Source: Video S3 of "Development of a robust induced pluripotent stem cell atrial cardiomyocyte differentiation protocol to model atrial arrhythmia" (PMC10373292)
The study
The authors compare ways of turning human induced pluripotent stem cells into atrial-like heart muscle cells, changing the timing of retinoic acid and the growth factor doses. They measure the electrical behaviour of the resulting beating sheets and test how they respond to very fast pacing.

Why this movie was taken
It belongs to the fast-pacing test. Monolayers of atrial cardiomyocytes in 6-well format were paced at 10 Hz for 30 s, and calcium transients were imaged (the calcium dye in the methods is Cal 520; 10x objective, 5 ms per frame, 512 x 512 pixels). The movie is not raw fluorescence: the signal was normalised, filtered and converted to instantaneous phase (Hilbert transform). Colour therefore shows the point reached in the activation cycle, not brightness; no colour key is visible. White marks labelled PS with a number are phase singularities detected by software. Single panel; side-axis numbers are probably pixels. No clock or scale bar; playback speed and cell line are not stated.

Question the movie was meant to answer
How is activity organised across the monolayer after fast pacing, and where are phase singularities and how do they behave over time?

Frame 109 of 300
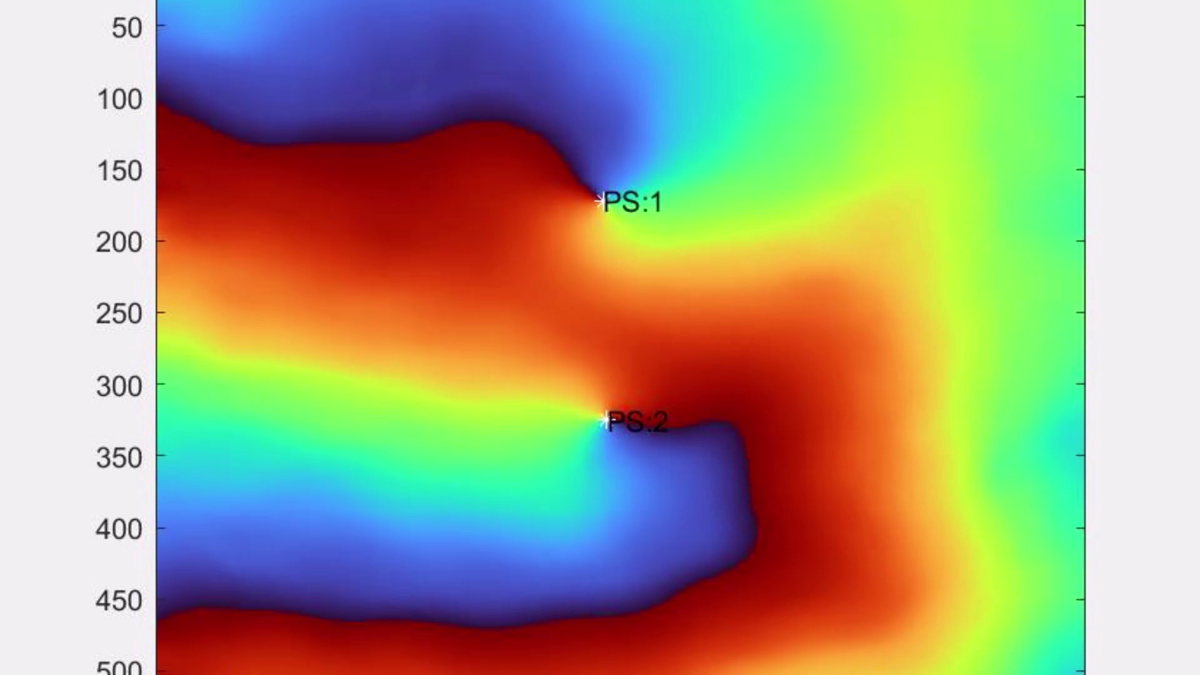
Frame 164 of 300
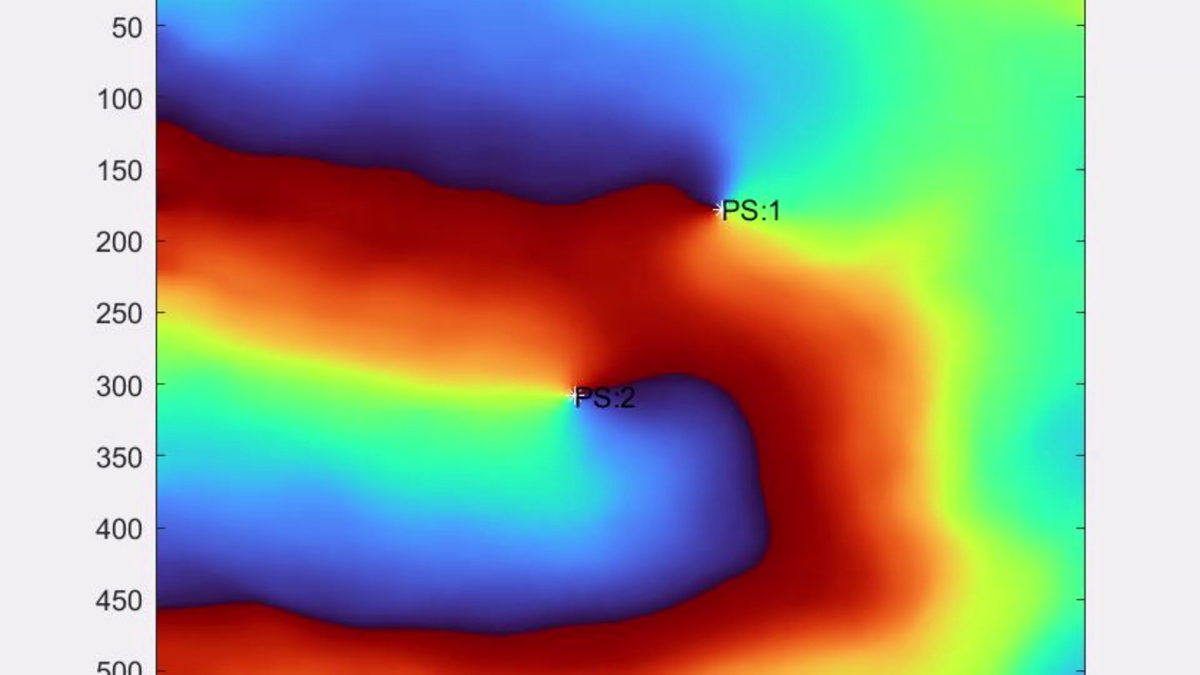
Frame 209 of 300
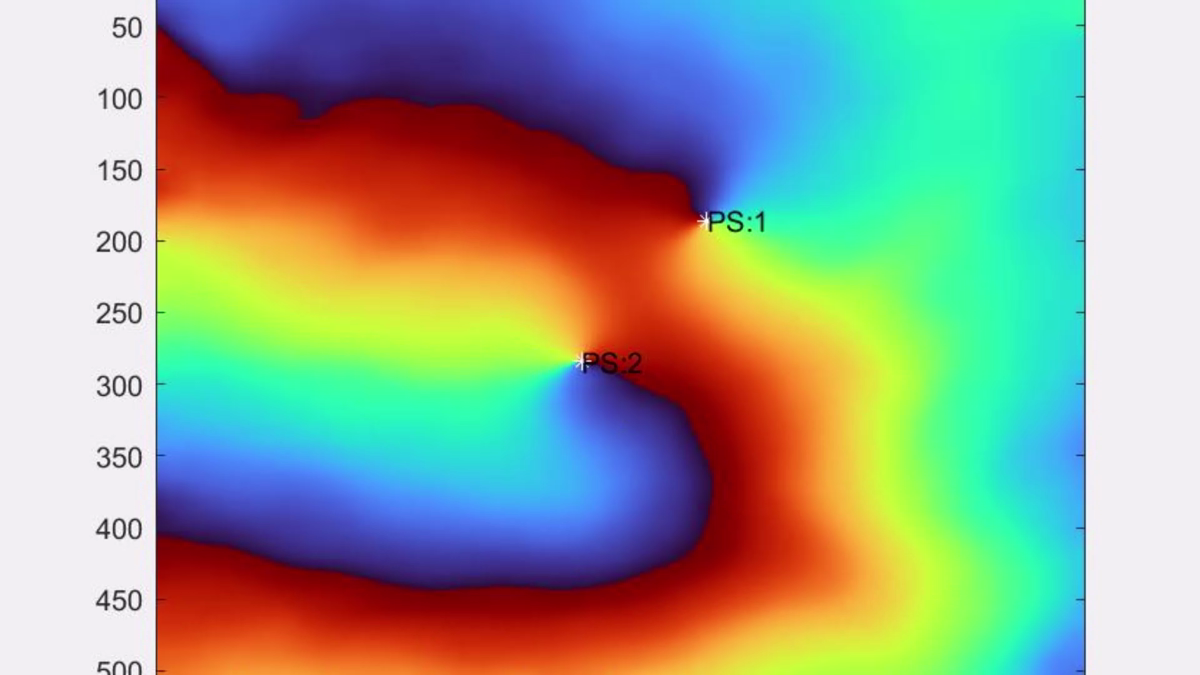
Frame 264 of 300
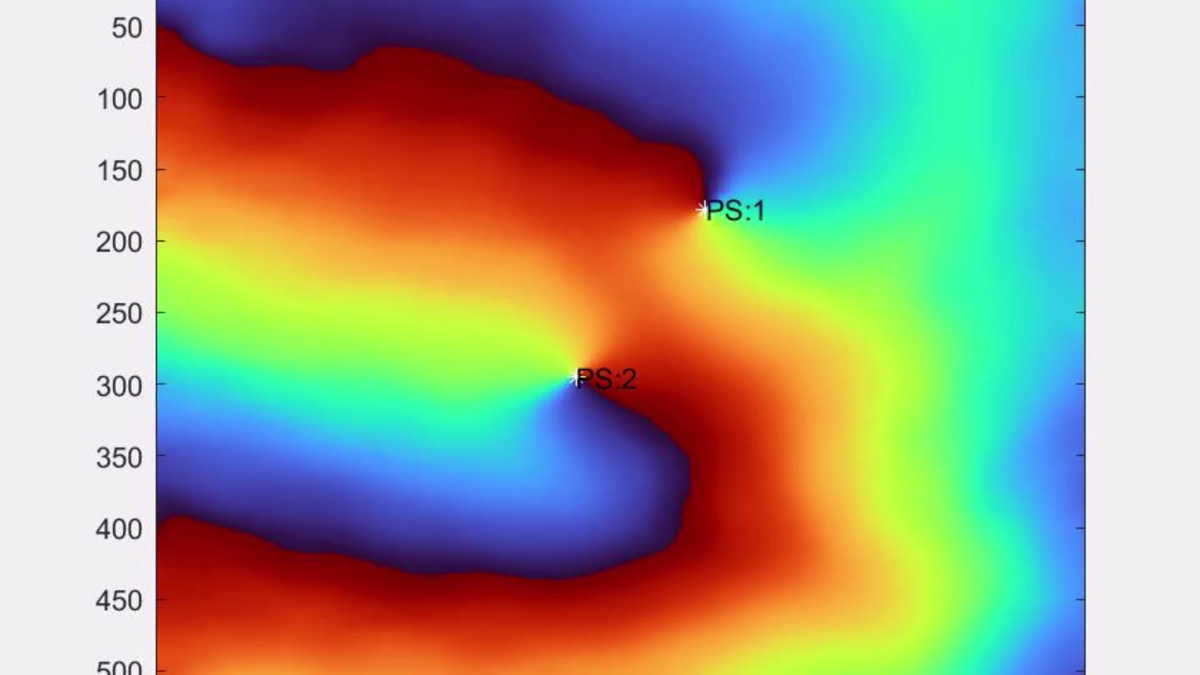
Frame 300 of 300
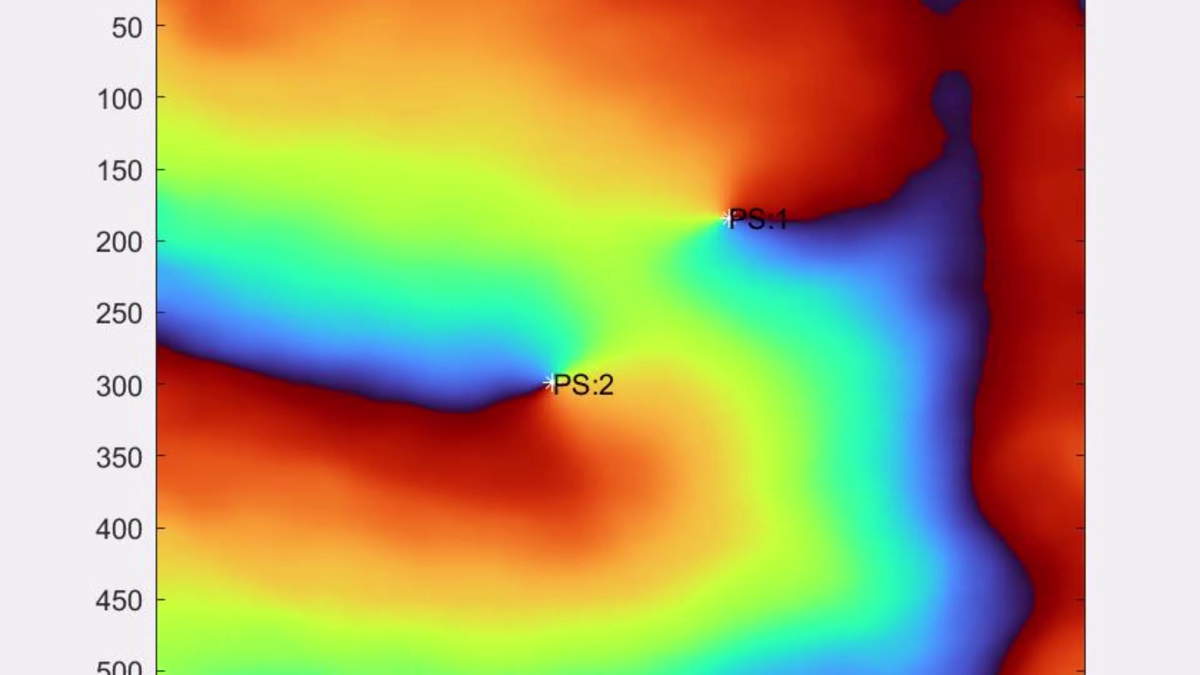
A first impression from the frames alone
The line joining the two same-handed cores tilts clockwise, in their own spin direction, then stays tilted. Seen: up to about frame 120 the cores lie one behind the other along a line roughly parallel to the margins. From about 129 PS:1 shifts toward the far margin and PS:2 later toward the near one, so the line is strongly tilted by 180-188. It partly relaxes, wobbles, and remains tilted to frame 300. The notes treat these as separate meanders; together they look like a partial clockwise turn of the pair. Established: like-handed spirals cannot annihilate, and models describe interacting or bound like-handed spirals. Inference: the two circuits may be coupled through the collisions between them. Independent meander in uneven tissue could give the same tilt.

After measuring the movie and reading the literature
One rotor core hops; its partner shifts later
In one recording of a sheet of human atrial-like cells, two electrical whirlpools spinning the same way stayed nearly still for about 16 turns; then one slid to a new spot and the other moved half as far about 3 to 4 turns later, leaving the line between them tilted by about 35 degrees.

This is one event in one recording, and no independent repeat was found. The cause cannot be settled here: that needs more events, and the one test possible in another monolayer, S4, found that like-handed pairs turn with their spin no more than time-shifted false pairs do (10 of 13 against 69%).

The tilt itself is real. Both rotors turn the same way, by winding number in all 290 frames where both were detected and in 298 of 300 frames of raw Video S1. S1 is the same recording started about 65-73 frames earlier, so it checks processing, not repeatability. In S1 the line joining the cores holds at -2±2 degrees for about 16 turns, swings clockwise within some 6 turns, and stays near 34 degrees. The movie exaggerates the angle, being stretched sideways by about 1.26. The S3 overshoot to 48 degrees, the relaxation and the slow wobble are absent from S1. Processing may add them, since a shared signal imitates their sign, but the imitation was weaker than the real wobble and far-field jitter was no larger in S3. Image position, brightness and sharpness do not change.

The picture of a pair turning together fits less well. Core 1 moves 70 units. Core 2 moves 35, with its half-way point 38 frames, over three turns, later; S3 gives the same lag. The midpoint moves too. The large phase change arises at core 1 and spreads outward; left, right and bottom keep their rhythm while the top follows.

What remains is a local hop of one core, then a smaller move of its neighbour. The cores lie about half a wavelength apart, complete equal turns, and their arm offset changes from about -130 to -150 degrees. The first move may have provoked the second, but this is untested. Against it, a small phase change lay to the right of both cores before the hop, core 2 drifted slightly at the same time as core 1 began, and S1 shows no significant zero-lag correlation. A shared precursor or two independent moves remain open. No permanent dead spot marked the old core 1 site, so the core was probably functional (inference).

The paper calls the rotors stable and stationary; Fig. 5 shows only the tilted arrangement. Closest opened work on atrial sheets did not assess core meander (PMC5509676) or reports fixed cores (PMC6004038). Core drift is ordinary; the staggered rearrangement of a like-handed pair is the new instance, and older likely sources were not searchable.

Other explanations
Shares of the cause of core 2's move, with 35% for response to core 1.
1. Two independent hops in uneven tissue, about 30%. For: two separate local moves, and fine dark patches near the cores. Against: both within about 70 frames after about 170 quiet ones. No permanent low-signal hole at the old core 1 site speaks against an anatomical anchor at this resolution, not against subtler unevenness.
2. A shared local precursor moving both, about 20%. For: small phase change to the right of both cores from about frame 165 and simultaneous small departures at 180-184. Against: main moves are staggered and unequal. Zero-phase filters could spread a later change backwards by several frames.
3. Mutual turning of a bound pair, the first reader's idea, about 10%. For: net tilt is in the spin direction; S3 tangential motions correlate 0.74 overall (circular-shift p below 0.001), 0.82 before and 0.82 after. Against: those do not hold in S1 (0.19; -0.54 before), moves are sequential, the midpoint shifts, a plateau follows, and S4 shows no excess.
4. Outside wave or stimulus, about 5%. Three far-field sides are undisturbed.
Phase-map artefact: rejected for the sustained tilt. It is a likely but unproved source of the S3 wobble: a fake shared signal at 30% of median amplitude gave correlations 0.55-0.66 in 3 of 3 runs, mixed at 20%, none positive at 10%, yet pair-angle wobble of only 3-4 deg against about 6 in S3. The fit of S3 angle to the whole-field mean phase is R2 0.95, but 0.87 in S1 too, and far-field phase jitter was no larger in S3 than in S1, which is against it.

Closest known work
Nearest opened: PMC5509676 (passages): hESC atrial sheets with stable pacing-induced rotors; core meander was not assessed because recordings were short. Same kind of preparation; no like-handed pair.
PMC6004038 (passages): HL1-6 atrial re-entry cores are groups or lines of blocked cells, fixed for the recording. Differs: here a core relocates.
PMC12672457 (passages): simulated opposite-handed pairs, each unperturbed by its partner until feedback pacing. Differs in handedness; speaks mildly against strong coupling.
PMC10373292 (source, opened): same recording, called stationary.
Abstracts only: PMC3732196 (multi-armed spirals, neuron model), PMC5561252 and PMC7840178 (spiral drift under fields or light).
Recalled but not found by search, so untested: cultured-heart multi-arm spirals, theory of like-vortex interaction. Left as new: one example of a like-handed atrial pair changing arrangement in a staggered way. Core drift and meander as such are established.

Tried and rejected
Rigid turn about a midpoint: rejected. Stage or focus shift: rejected. External wave: three far-field sides unchanged. Tilt made by the authors' pipeline: rejected from raw S1. Synchronous counter-motion as proof of coupling: S3 r=0.74 does not hold in S1 (r=0.19) and its sign can be imitated by a shared signal. S4 raw count of 12 of 15 pairs turning with spin (10 of 13 after a separation limit) vanishes against time-shift surrogates. Not run: S2 tracking, more events, other like-handed pairs in quiet sheets. Limits: zero-phase filters blur onsets by several frames; S4 was sampled every second frame; 5 ms per frame comes from the Methods and playback may be subsampled, so times are given in turns.

